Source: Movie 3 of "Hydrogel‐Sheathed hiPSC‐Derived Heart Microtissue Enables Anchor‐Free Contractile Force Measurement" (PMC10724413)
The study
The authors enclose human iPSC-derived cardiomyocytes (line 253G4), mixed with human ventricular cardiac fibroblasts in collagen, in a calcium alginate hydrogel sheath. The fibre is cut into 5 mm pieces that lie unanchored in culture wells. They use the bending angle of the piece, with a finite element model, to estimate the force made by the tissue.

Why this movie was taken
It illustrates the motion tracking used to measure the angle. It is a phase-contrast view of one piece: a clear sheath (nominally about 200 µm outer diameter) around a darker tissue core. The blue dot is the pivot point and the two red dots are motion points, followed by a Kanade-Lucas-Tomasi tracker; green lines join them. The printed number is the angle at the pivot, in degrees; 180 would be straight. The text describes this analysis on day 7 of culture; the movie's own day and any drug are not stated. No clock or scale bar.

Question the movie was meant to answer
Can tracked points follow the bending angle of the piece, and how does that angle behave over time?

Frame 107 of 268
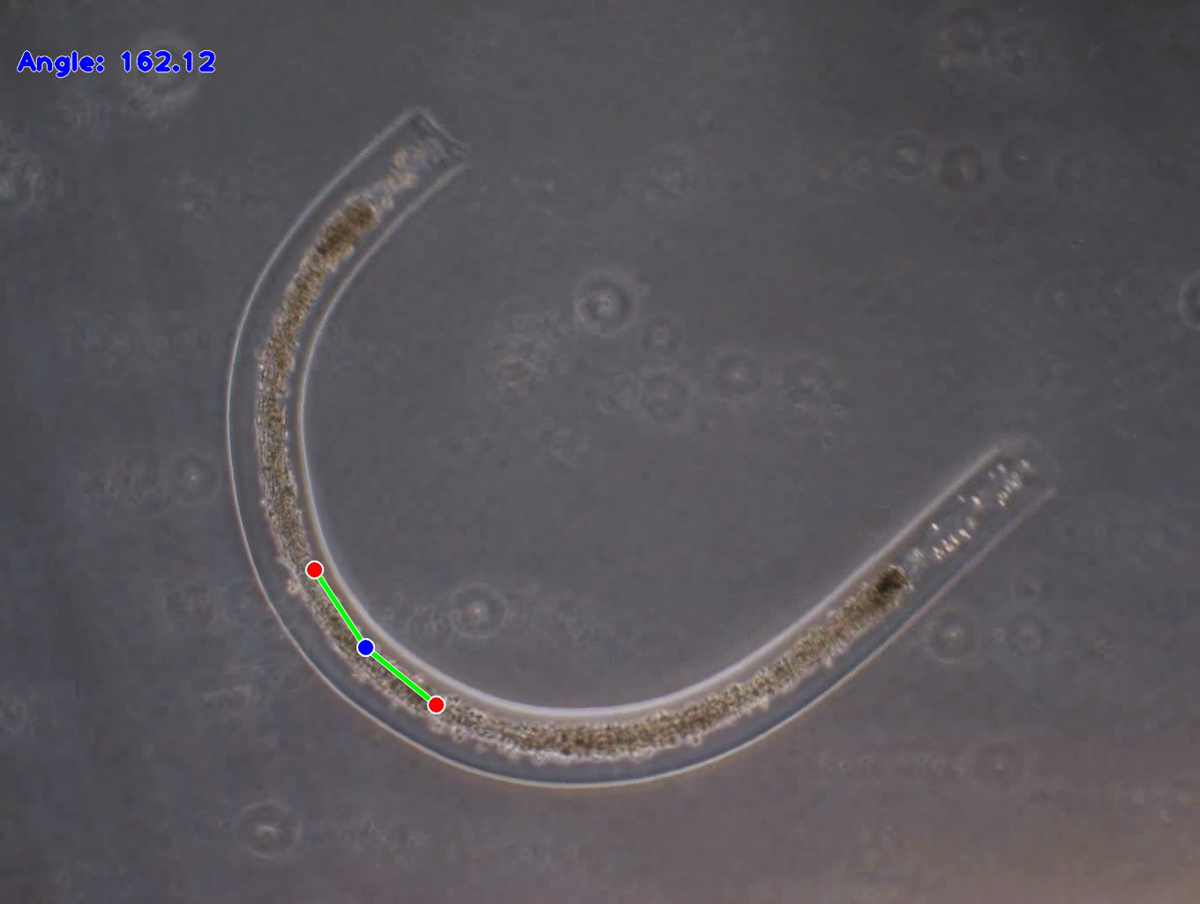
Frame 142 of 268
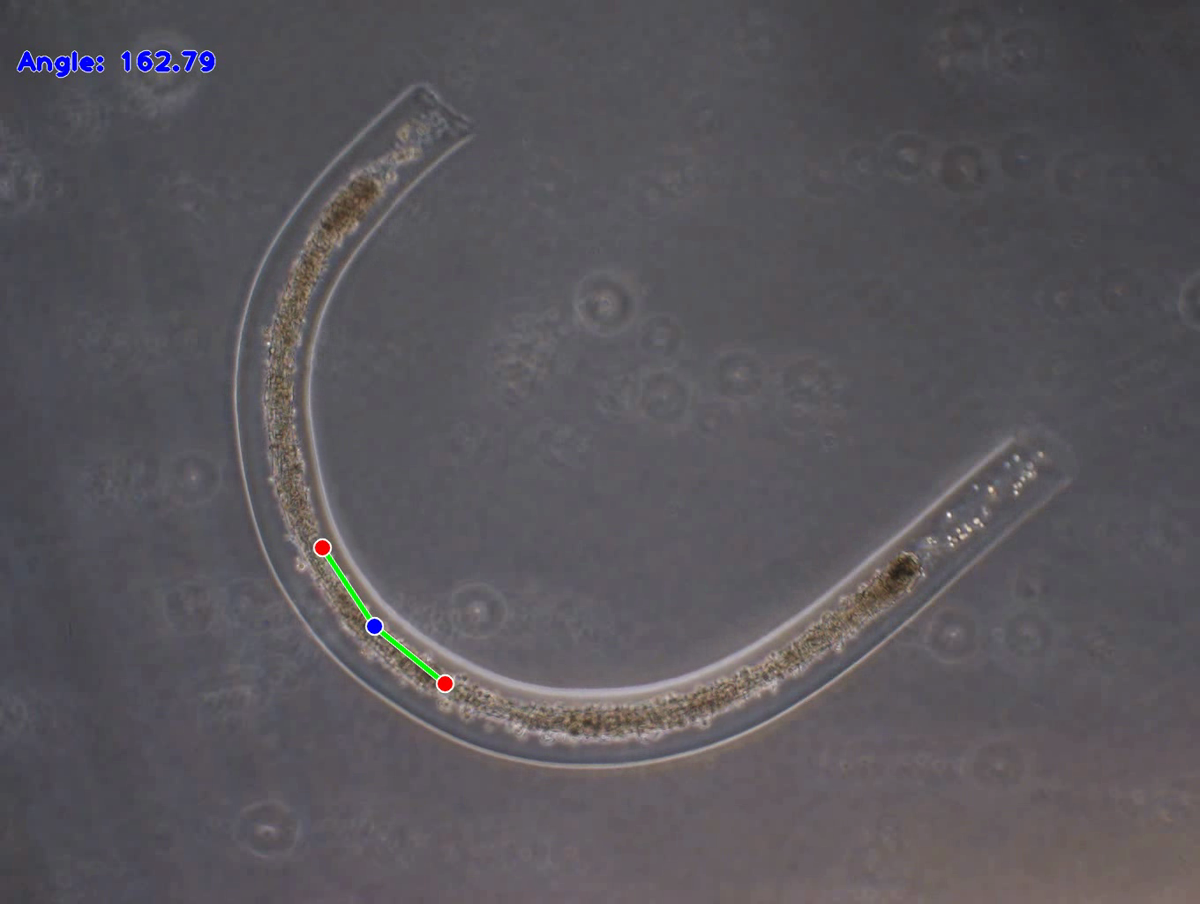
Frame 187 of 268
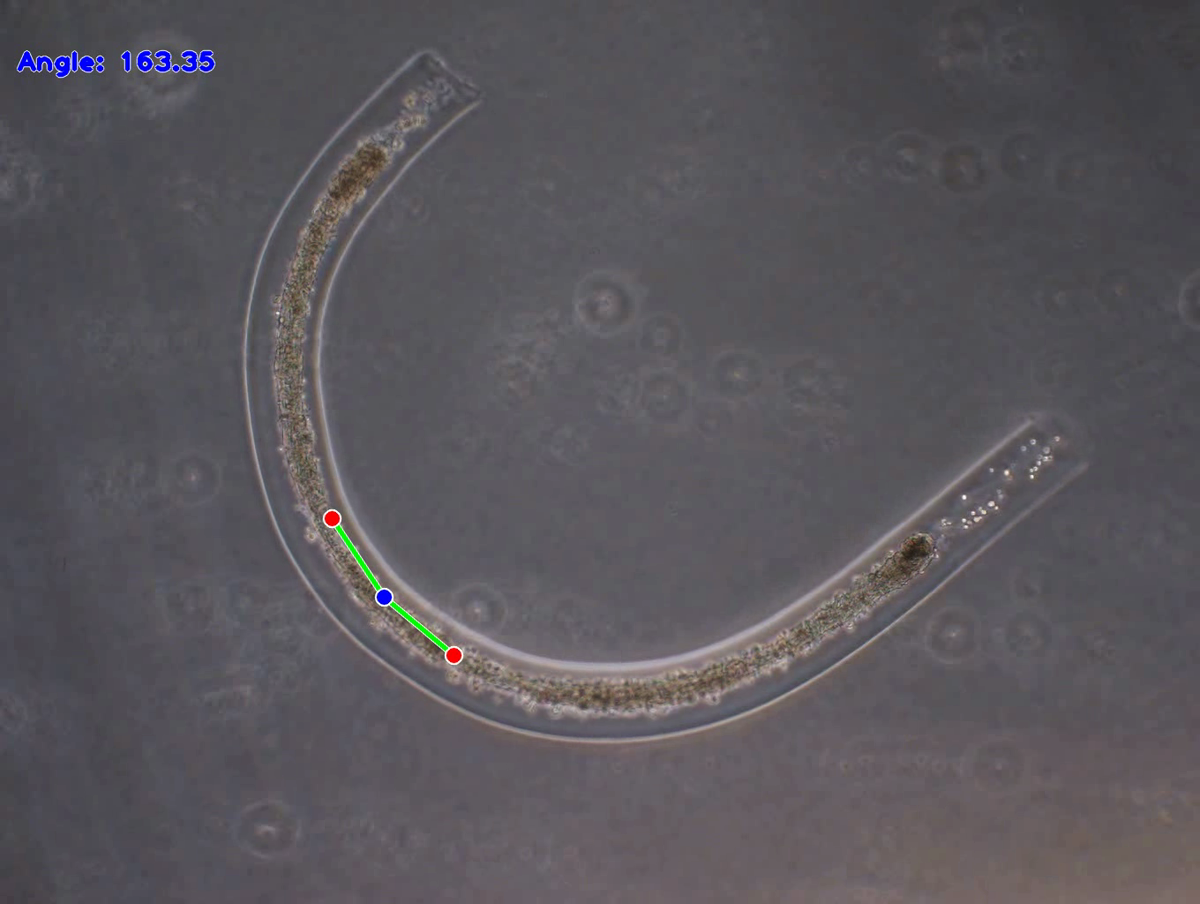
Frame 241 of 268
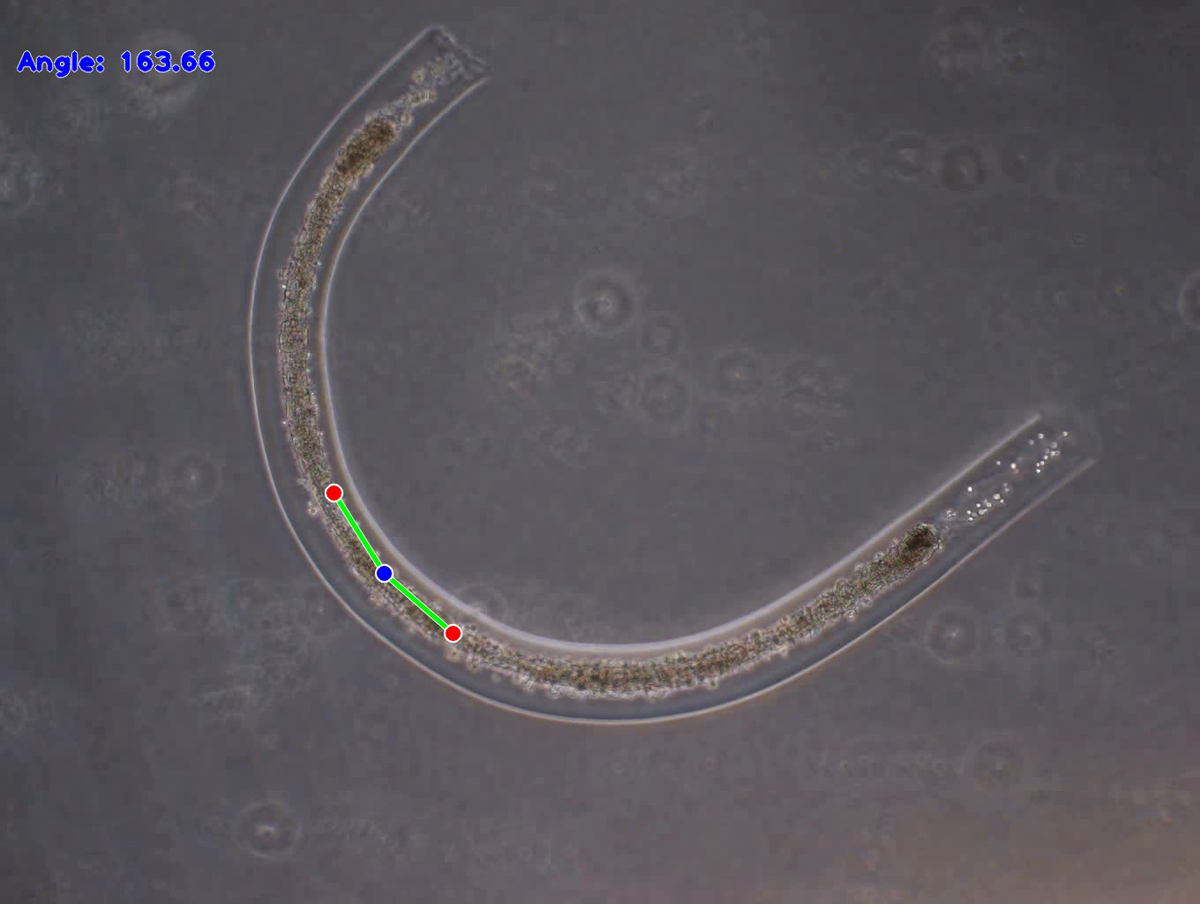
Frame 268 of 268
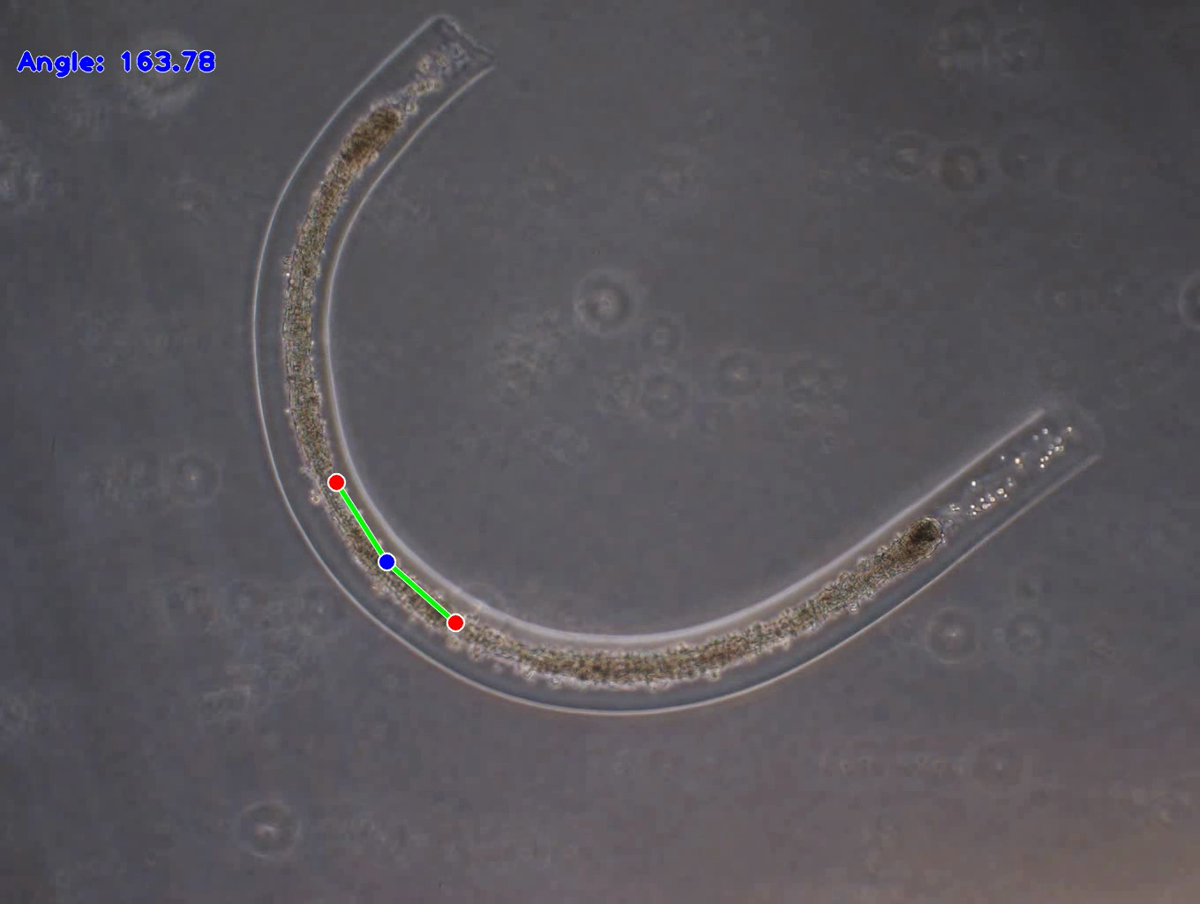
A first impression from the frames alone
The free piece advances in beat-locked steps toward its open side, opposite to jellyfish-like propulsion. Late in the movie the kymograph becomes a staircase: the bend dips toward its convex side in each contraction, recoils past its old position, then stays nearly flat through the rest. A bell-like swimmer that closes quickly usually moves convex side first, but this piece moves open side first. At low Reynolds number, retracing the same shapes at different speeds gives no net swimming. Inference: floor friction that differs between closing and opening, or arms that follow different paths out and back, could drive slow crawling. A weak current acting on a piece that is unstuck only while it moves could give the same steps.

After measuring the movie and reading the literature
Beating heart fibre mostly drifts with nearby particles
A loose, beating strip of lab-grown heart tissue seems to step forward with each beat, but specks beside it drift in nearly the same direction and faster, so most of its travel is probably being carried by moving liquid, with clear steps appearing when one arm seems to catch.

Whether the beat drives the travel cannot be settled here: nobody rotated the piece, stopped its beat or added a bead field, and there is one piece in one movie. What follows is the best-supported reading.

The piece does move across the field, and late in the movie in steps. I tracked patches along the core, independently of the authors' markers. Each beat closes the arms by about 60 px. The centroid hardly advances in closing and gains about 3-5 px in opening. That looks like a power stroke, but before frame 202 the piece also glides at rest. A constant velocity plus a reversible stroke accounts for most of the axial motion: closing cancels the drift and opening adds to it. In 14 free intervals longer beats give longer steps, though the fit leaves room for 1.8 px per beat and beat length is confounded with time.

Suspended particles, the test the first reader asked for, are already in the pixels. Removing the static background reveals faint drifting specks, one visible by eye. Three of four candidates could be followed well. They head at 68.5-70.1 degrees; the piece heads at 70.2-70.3 degrees in its two long free stretches, while its open side faces 51-59 degrees. All three are faster, 1.1-1.4 px per frame against about 0.6-0.7.

From about frame 203 the piece slows to 0.24 px per frame while the only speck still trackable keeps 1.11. In these four intervals right-arm points move 0.4-2.3 px per beat and the left tip 4.5-6.8 px, so the piece pivots; two earlier intervals, from frames 16 and 79, look alike. I infer that the right arm catches and the beat partly frees it.

Several measurements go against this. Late travel is 17 degrees off the particle heading as well as 31-37 degrees off the open axis. The late rectified terms are clearly above zero, about 1.2 and 2.0 px per beat, so a small friction-rectified crawl remains possible. The long-lived speck is stirred by the beat, and the fourth, weak speck moved at 0.80 px per frame. Stage drift is less likely, because specks differ in speed.

The paper plots angle and frequency, not travel. PMC6631712 already notes that loose alginate-shelled fibres move in medium. The first reader's alternative, a current on an intermittently stuck piece, fits better than crawling. This is mainly a flow effect of limited interest.

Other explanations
1. Crawling or swimming powered by beating. About 10% as main cause before 202, about 30% for the late steps. For: late rectified motion of about 1.2 px/beat axial and 2.0 px/beat perpendicular exceeds what the fitted resting velocity (0.12 px/frame, about 1.7 px/beat) adds; whole-movie axial rectified term 0.0070 +/- 0.0016; tip loops enclose 30 +/- 20 and 43 +/- 25 px2 for 31-34 px strokes; 1.8 px intercept. Against: before 202, motion continues at rest on the particles' heading, and 3 of 3 good tracers outrun the piece. Loop areas are small and may include tracking error or out-of-plane motion.

2. Stage or plate drift with rings in the optics. About 10%, alone or as a contribution. For: static rings; piece and specks head the same way. Against: specks differ in speed, and the piece slows while P1 does not (1 of 1 tracer available then).

3. The piece pumps fluid and specks follow. Minor. For: P1 has a beat-locked residual, and specks could be entrained. Against: P1 keeps 1.11 px/frame when piece travel falls to 0.24, and P3, beyond the right arm, is the fastest.

4. Straightening mistaken for travel. Rejected as main cause: both arms and the bend move the same way (84-169 px in y), although the resting chord widens from about 674 to 714 px.

5. Marker slip. Rejected: independent patches agree.

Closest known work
PMC6631712 (passages opened), the nearest: alginate-shelled adipocyte microfibres 'move freely in a culture medium during their transportation and the exchange of medium', hence an anchoring device tested under imposed flow. Same: loose alginate-sheathed cell fibre displaced by medium. Left as new: only that a beating fibre shows drift with stroke and intermittent pivoting, in one piece.
PMC10724413 (source, opened): same specimen; translation not discussed.
PMC7765260 (search abstract only): a one-armed microswimmer moves only if body friction is anisotropic; bears on the crawling rival.
PMC9243582 (search abstract only): inchworm crawler using differential friction; an engineered robot.
Seven searches found no beating hydrogel-sheathed heart fibre that crawls; this does not prove absence.

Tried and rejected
Phase correlation near the right tip failed once the piece entered the window. Automatic onset detection merged rest and contraction in several rows of checks (starting at 9, 79, 93, 104, 216, 234); these were not used, and a check uses hand-set onsets. The split into 14 free and 6 slowed intervals was made after seeing the data. A brute-force particle search returned no output; line kymographs with two control lines replaced it. Speck P4 was too weak to rely on (0.80 px/frame, score 2.5). Supplemental Movie 1 (folder other5) cannot serve as a drift control because its view shifts.

